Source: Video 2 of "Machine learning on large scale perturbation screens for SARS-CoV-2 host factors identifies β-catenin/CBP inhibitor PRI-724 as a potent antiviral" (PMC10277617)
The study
The authors use machine learning on knockout and drug screens to predict host factors needed by SARS-CoV-2, then test PRI-724, a small molecule that disrupts the β-catenin/CBP interaction, in infected cultured cells.

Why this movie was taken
It belongs to a live-imaging series following infected cell layers over time with or without the compound. The cells are A549-AT, a human lung adenocarcinoma line stably expressing ACE2 and TMPRSS2, seeded in 96-well plates one day earlier. In the series, cells received PRI-724 (3 µM high dose or 1 µM low dose) or DMSO just before infection with SARS-CoV-2 (B.1.617.2) or SARS-CoV-1 (Frankfurt-1) at MOI 0.1. The file has no condition label; by file order it is probably SARS-CoV-2 with 1 µM PRI-724, but this is unsure. Single panel, label-free brightfield, no fluorescent marker. Imaged hourly for 48 h in a Spark Cyto plate reader; the last frame is printed 48 hpi (hours post infection). No scale bar is visible in the first or last frame.

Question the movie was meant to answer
Does the appearance or coverage of the cell layer change over 48 h after infection, and if so, when and how?

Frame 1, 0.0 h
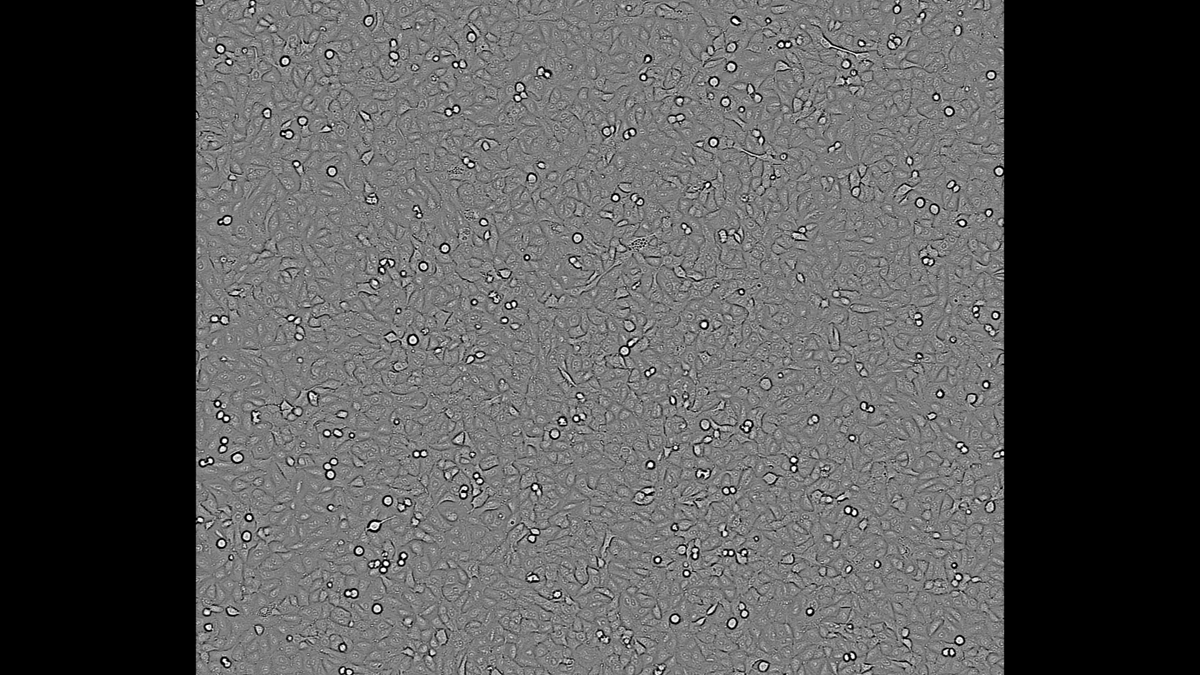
The A549-AT cells form a nearly confluent epithelial sheet, flat and polygonal to spindle-shaped, gripping the plate and each other, with nuclei and nucleoli faintly visible in many of them. ACE2 on their surface gives the viral spike its receptor, and TMPRSS2 cleaves spike so the virus can fuse at the plasma membrane. In other work, infected cells of this kind display spike and can fuse with ACE2-bearing neighbours into syncytia, then round up, die and detach. At MOI 0.1, roughly one cell in ten should receive virus first, so damage would have to spread through later rounds of infection. PRI-724, if this is a treated well, would block β-catenin from recruiting the coactivator CBP, shifting Wnt-driven transcription and proliferation; the movie asks whether the layer then survives.

At the start the sheet looks healthy and is still growing. Scattered cells have rounded into refractile spheres, and many sit in tight equal pairs, most likely daughters just finishing division; some single spheres may be in mitosis, or loosely attached or dying. A few cells are irregular or vacuolated, probably background stress. No gaps or clear syncytia interrupt the layer, as expected before virus has had time to replicate, so this is the baseline for later loss.

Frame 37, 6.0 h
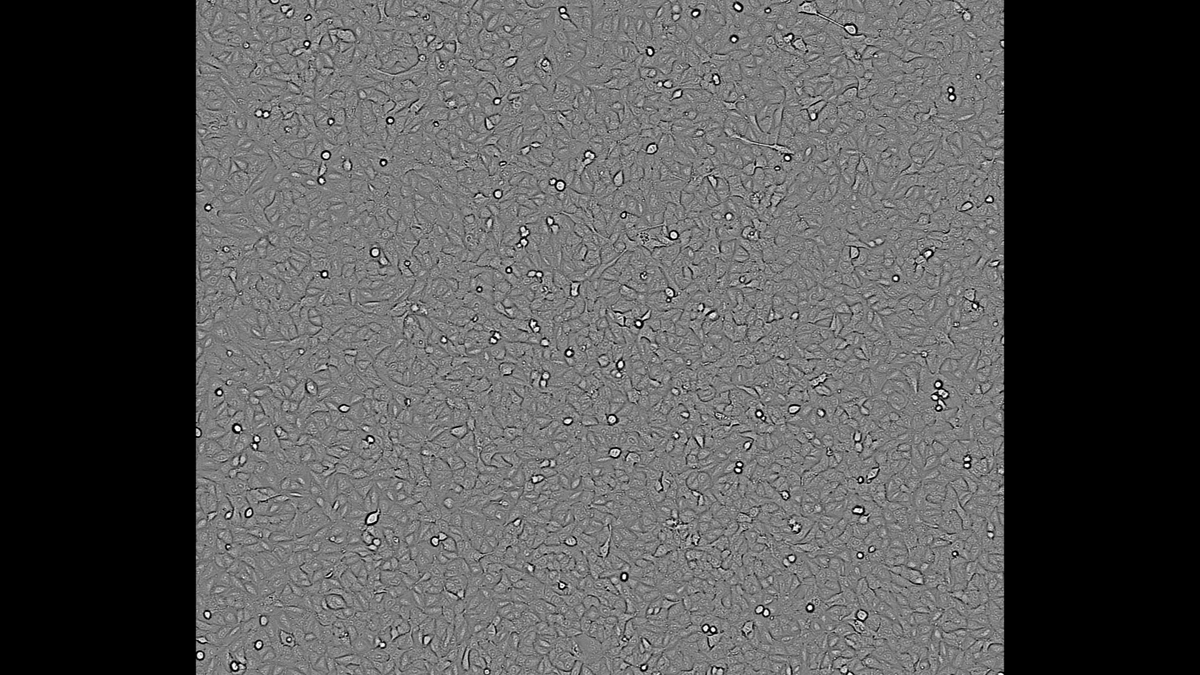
The layer settles into a flatter, denser sheet, with no sign yet of viral damage. Rounded cells stay common, perhaps slightly more so, for the first two hours, then thin out from about 3 h to roughly half the starting number by 6 h. They leave no matching holes, so most have probably spread back into the sheet as daughters finishing division, although loose or dead cells drifting off would also fit. Sister wells of the series, including ones that stay nearly intact to 48 h, lose their rounded cells over the same hours, so recovery from handling at infection and crowding explain the fall better than virus or an effect of PRI-724 in this well alone.

One large refractile cell stays swollen throughout, too long for ordinary mitosis, and is probably stressed. A small smooth patch is either a very flat cell or a tiny gap. No syncytia are evident; in other work, 6 h is still within about the first replication cycle, so hidden infection is not excluded.

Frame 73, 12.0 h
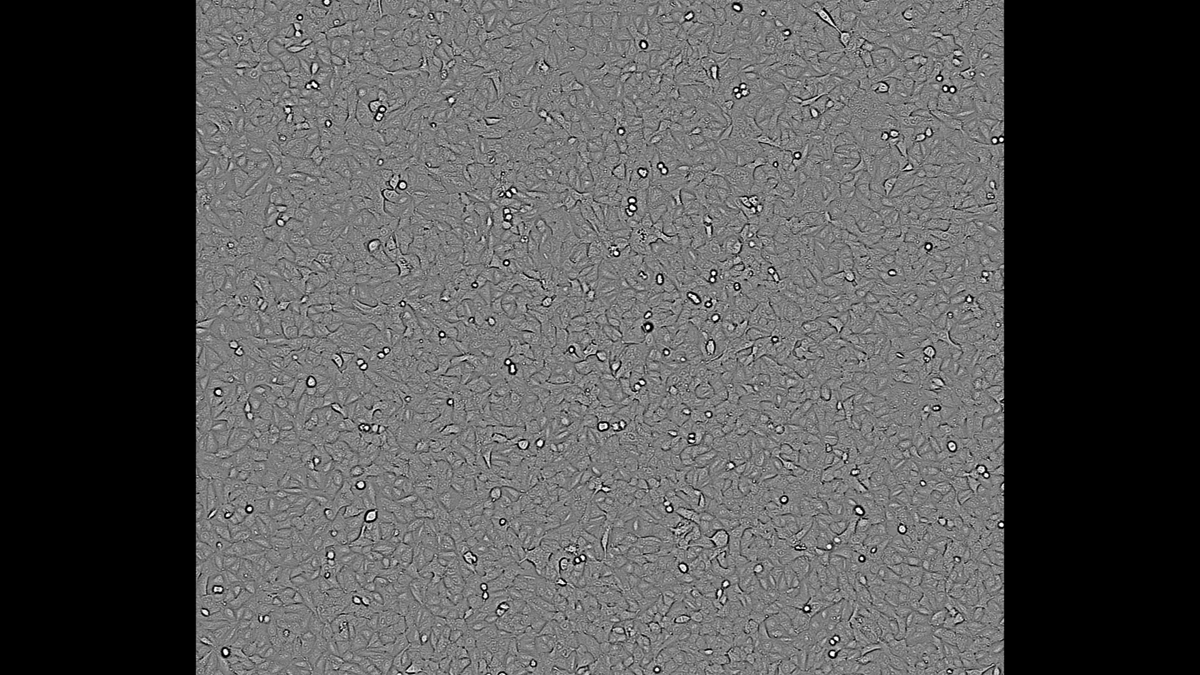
The sheet is still renewing itself rather than breaking down. Between 6 and 12 h the A549-AT cells stay packed edge to edge, while rounded cells keep appearing in new places, many as close equal pairs, and others flatten out of view. Their number now falls only slowly, so division continues at a lower rate, and PRI-724, if present, has not stopped it.

A few cells do not follow this cycle. The swollen refractile cell persists, and a sphere beside a spindle-shaped cell stays rounded for hours, too long for normal mitosis, so both are probably stressed or dying. Next to a long-standing irregular cluster, one cell becomes large and sharply outlined by 11 to 12 h. It could be retracting, or be an early syncytium, but its nuclei cannot be counted. In other work, first progeny virus is out by now, yet no focus of damage is spreading here.

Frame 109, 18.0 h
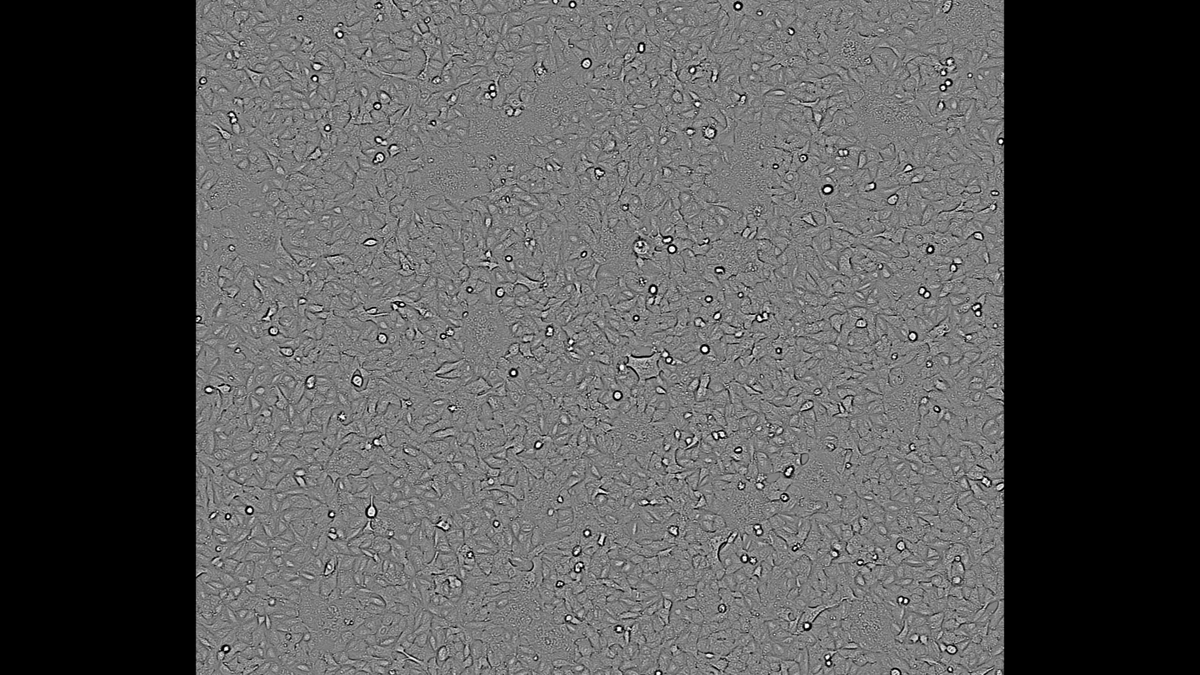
The infected A549-AT cells now appear to be fusing: this is the first convincing sign of viral damage. By about 13 h, small smooth patches without cell borders have opened toward the upper left and upper right; more sites join them by 15 to 16 h, and by 18 h they are larger and more numerous. Many hold clusters of small round bodies, probably pooled nuclei, which argues for flat syncytia rather than bare plastic. The likely cause is newly made spike at the cell surface binding ACE2 on neighbours, with TMPRSS2 triggering fusion, so each focus can recruit adjacent cells without released virus. If PRI-724 is present, it has not prevented this.

The large outlined cell seen at 12 h turns irregular and star-shaped. Others like it contract or pull into concave, stretched forms within hours, and one near the centre persists to 18 h. These are probably syncytia or retracting cells under tension, which strengthens the earlier syncytium suggestion.

Between foci, the sheet stays packed and rounded pairs still appear, so fusion precedes any widespread detachment.

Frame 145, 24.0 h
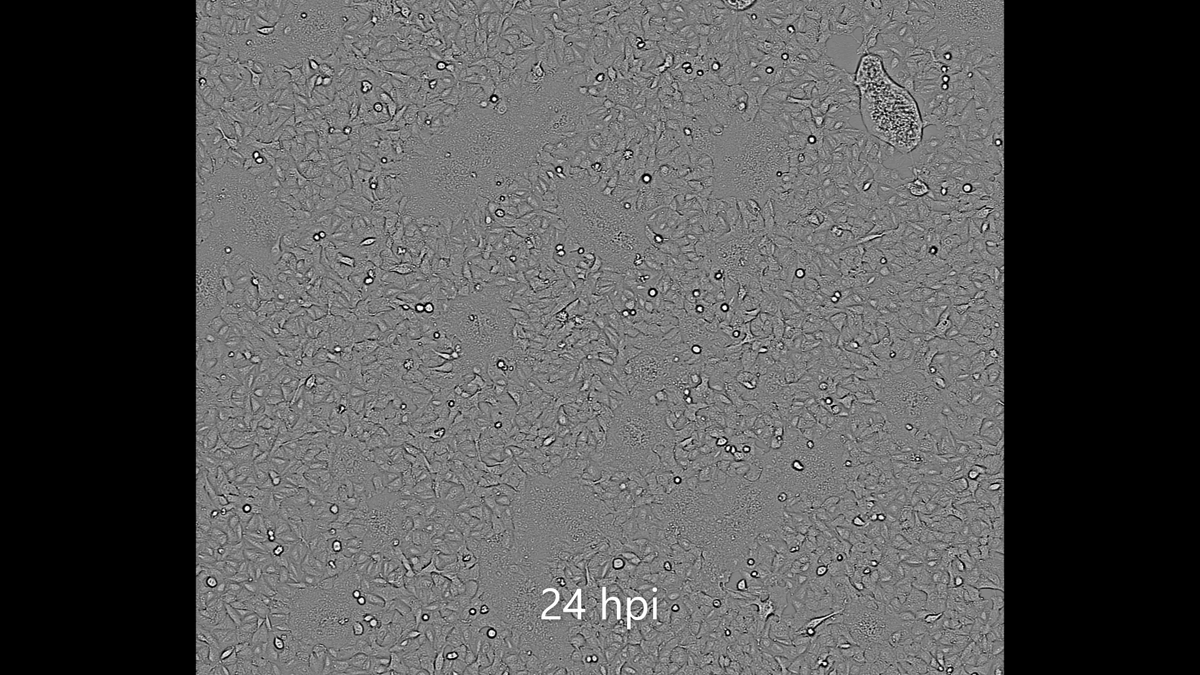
Cell fusion now dominates the damage: syncytia recruit cells at their edges, and neighbouring foci in the lower centre run together into broad borderless fields from about 21 h. The spread is contiguous, as expected if spike on each syncytium keeps engaging ACE2 on the cells beside it. Whichever compound is present, it has not stopped fusion.

The star-shaped cell near the centre relaxes by 20 h and becomes a flat patch holding a cluster of small bodies. It was therefore probably a young syncytium under passing tension, rather than a dying cell.

One syncytium then collapses. Near the upper right, a curved free edge shows at 20 to 22 h, a stretched granular body at 23 h, and a compact, sharply outlined mass packed with nucleus-like bodies at 24 h. Adhesion has probably failed against cortical contraction, leaving smooth, perhaps bare, plastic around it.

Most other syncytia stay flat, and rounded pairs persist in the intact sheet, so the layer is fusing much faster than it detaches.

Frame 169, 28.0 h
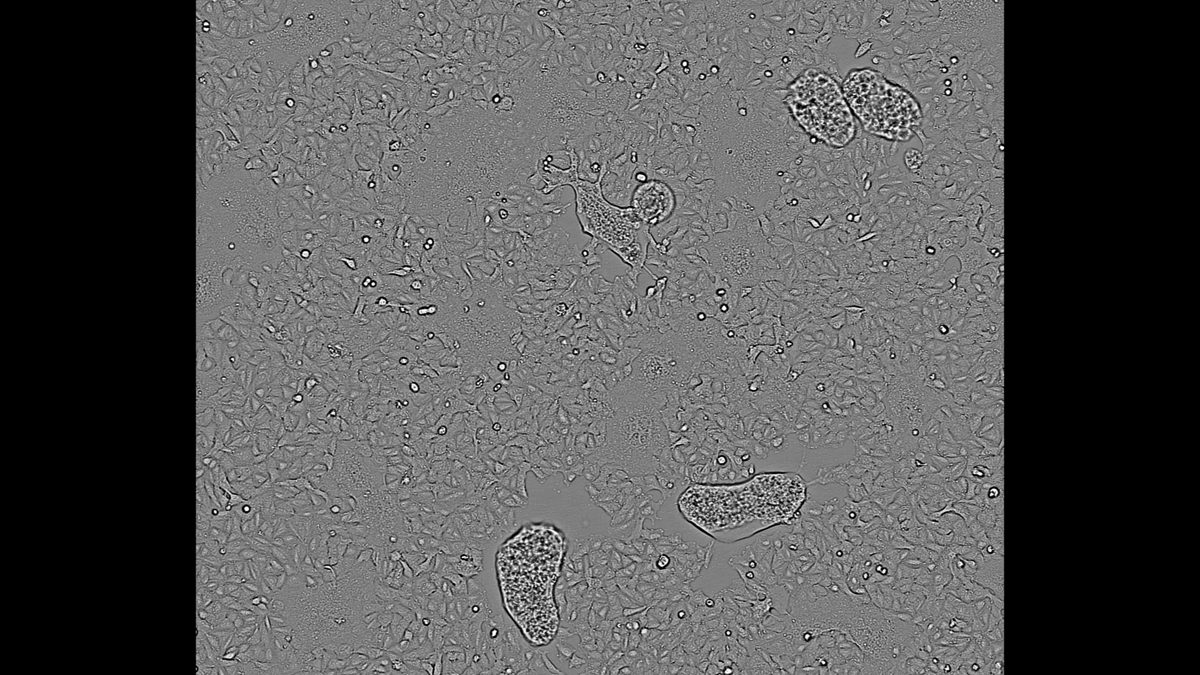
The syncytia have moved from fusing to collapsing. The broad lower-centre field, still flat at about 25 h, pulls into a dense granular mass by 26 h and is compact by 28 h. Its neighbour follows, still held by thin tethers at 27 h and rounded up at 28 h, while a third above the centre is mid-retraction with branched attachments. Each shrinks within about an hour after many hours spent flat, so adhesion probably gives way abruptly to actomyosin tension.

The retracting syncytia leave featureless plastic, unlike the finely textured fields before, confirming that those patches were spread cytoplasm. Unfused cells stay attached along the scalloped margins.

Other compact masses appear and vanish between hourly frames without damaging the sheet beneath, so they are probably detached syncytia drifting over it. The second mass now beside the upper-right one is likely such an arrival rather than a split. Detachment is therefore catching up with fusion, though much of the sheet remains intact.

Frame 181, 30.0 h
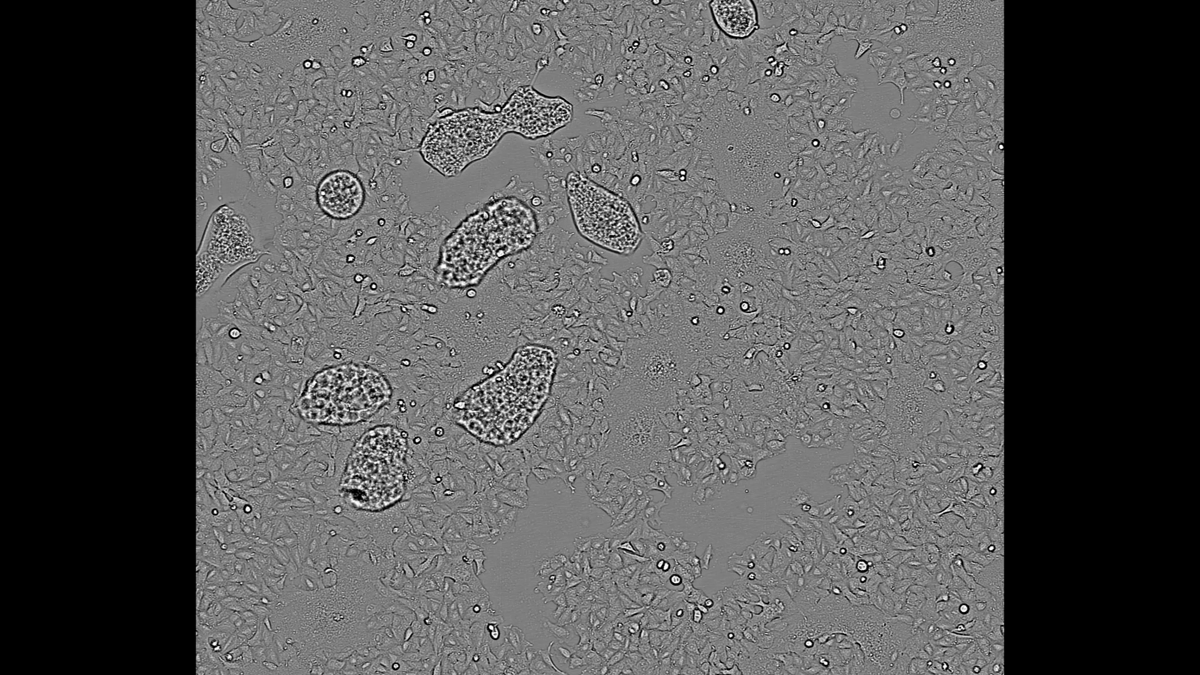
The collapsed syncytia now complete the sequence by letting go of the plate. The two lower masses stay in place to 29 h, then are gone by 30 h, leaving open plastic bordered by unfused cells that still hold on. One upper-right mass leaves by 29 h and the other by 30 h, which fits the pair having been separate bodies.

New foci keep collapsing. The flat field in the upper left contracts by 29 h into two lobes joined by a neck, with trailing tethers, then loses most tethers by 30 h. The two lobes probably reflect merged foci or uneven adhesion. The star-branched syncytium beside it compacts but stays at its site, and another is retracting at the left edge.

Several large masses appear by 30 h over sheet that looked intact an hour earlier, with no fresh gaps around them. They are probably floating syncytia, some from outside the field, so they cannot be counted as local damage. Other syncytia remain flat, and close rounded pairs persist among unfused cells.

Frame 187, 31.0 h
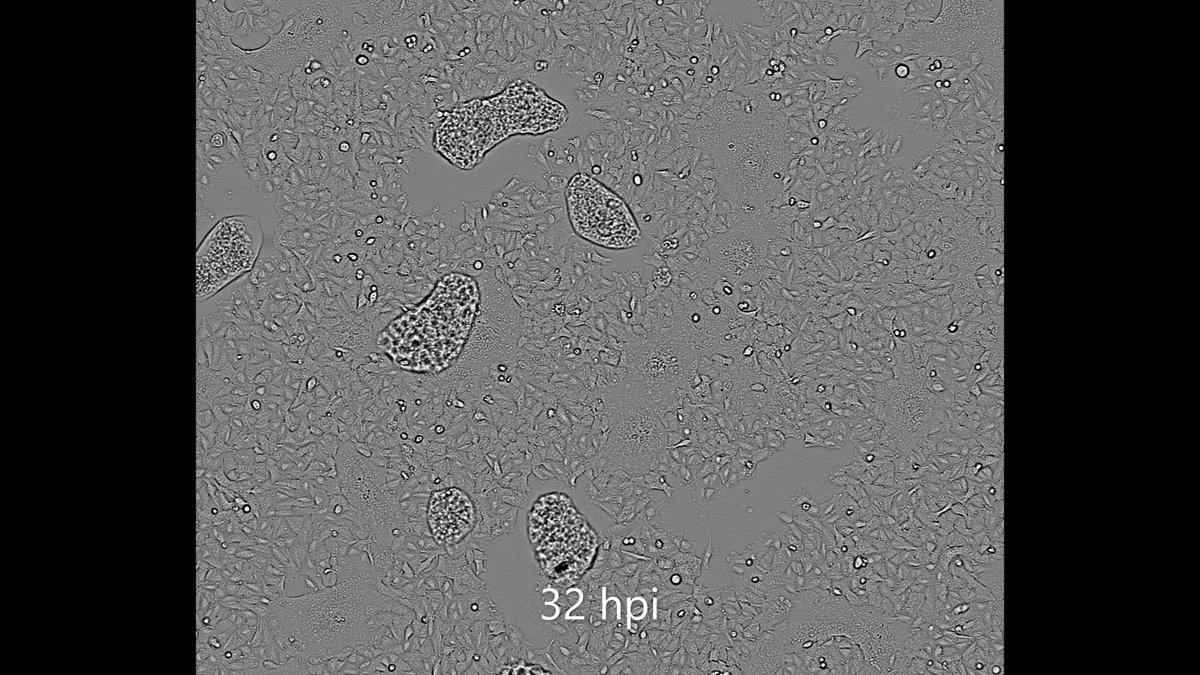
The detached syncytia now prove to be drifting bodies. One carries a distinctive dark inclusion that moves with it from over intact sheet to over the lower-left gap, and a tapered mass that probably matches one seen an hour ago has shifted too. Several others leave the field, exposing unfused cells and flat syncytia rather than fresh holes. This strengthens the earlier reading that such masses are no measure of local damage. They keep their outlines, so their membranes and cortex probably still hold together off the plate.

The syncytia still at their sites keep contracting. The two-lobed one shortens and its neck widens, merging the lobes into one body, as cortical tension would do within a shared cytoplasm. The star-branched one becomes a smoother oval, and the left-edge one rounds up. A curved free edge at the upper left probably marks another retraction starting.

Unfused cells still border the gaps, with at most a slight advance into them this hour.

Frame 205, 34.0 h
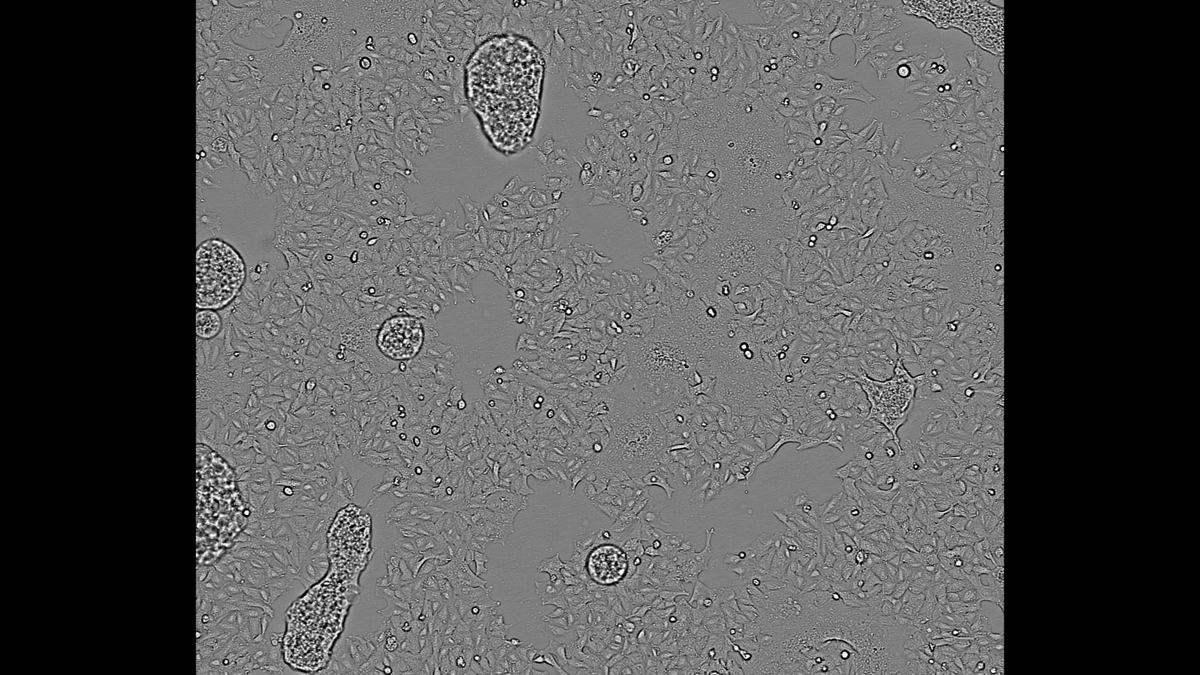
The syncytia are still detaching in waves, as foci that had stayed flat now fail in turn. In the lower left, two flat fields contract by 32 h into dense lobes linked by a long, tethered strand. By 34 h this body has shed most tethers and shortened, and its neck has thickened, consistent with cortical tension acting across shared cytoplasm. A star-shaped syncytium pulls in at the right, and a larger one retracts in the upper right corner.

The former star-branched oval leaves by 33 h, while the two-lobed mass becomes a teardrop and shifts, so it is probably free. Left of centre, a syncytium still flat at 31 h leaves bare plastic at the edge of an overlying mass by 32 h, and the whole gap is uncovered at 34 h; it probably contracted under that mass and left with it. Floating bodies touch at 33 h without visibly merging.

Surviving cells now move into the oldest gap, at the upper right: by 34 h they have covered roughly a third of the plastic bare there at 30 h. Some at its left margin have merged into a smooth, borderless body that pushes a lobe into the gap, so survivors are probably fusing as they spread.

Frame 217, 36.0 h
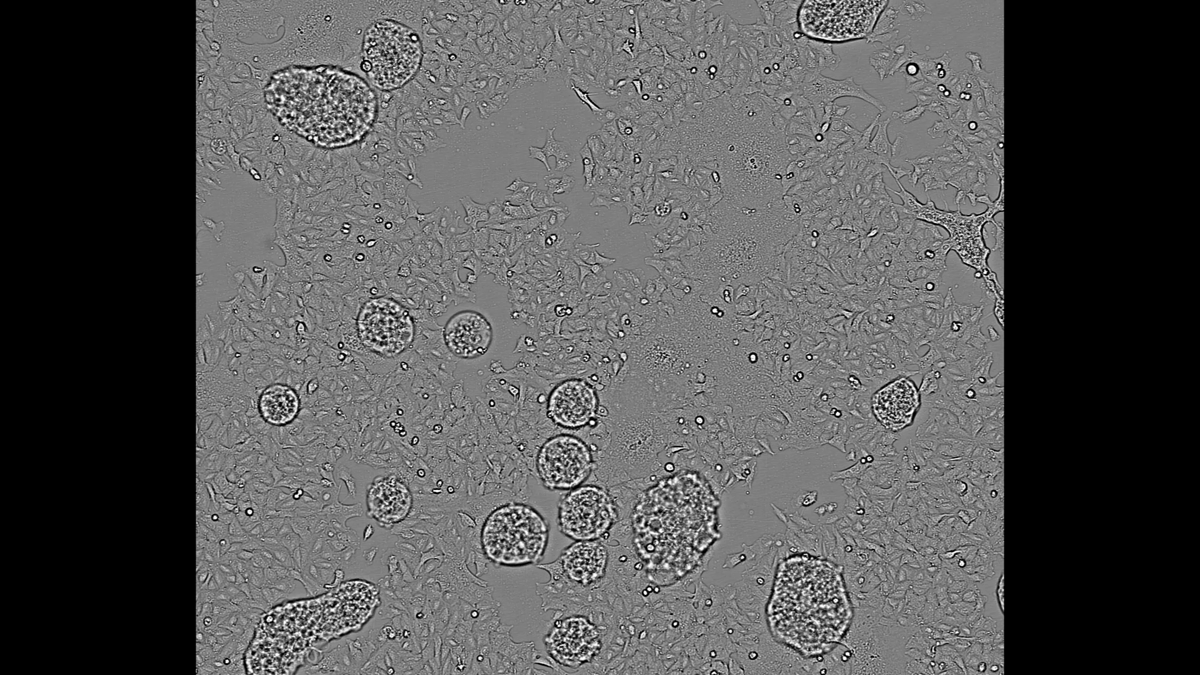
The infected layer keeps shedding syncytia, while some flat ones still resist. The star-shaped syncytium at the right drops its tethers by 35 h and stays put as a compact body, so some adhesion probably remains. By 36 h another is caught mid-retraction along the right edge, strung between branching attachments, as expected if contraction outruns patchy adhesion. The two-lobed body holds its site at 35 h, then swings and bends by 36 h, so it is now largely free.

Nearly twenty large masses lie over the field at 36 h, mostly over persisting unfused cells. Most are probably drifters, implying considerable detachment elsewhere in the well. Several touch in a chain without visibly merging. The large mass at lower right lies over a field that was still flat at 35 h, so local collapse there is possible but unproven.

Flat syncytia with clustered nucleus-like bodies persist near the centre, showing that collapse is not synchronous. Survivors have covered nearly half of the first upper-right gap by 35 h, by spreading or by fusing across it, while other gaps narrow less and none closes.

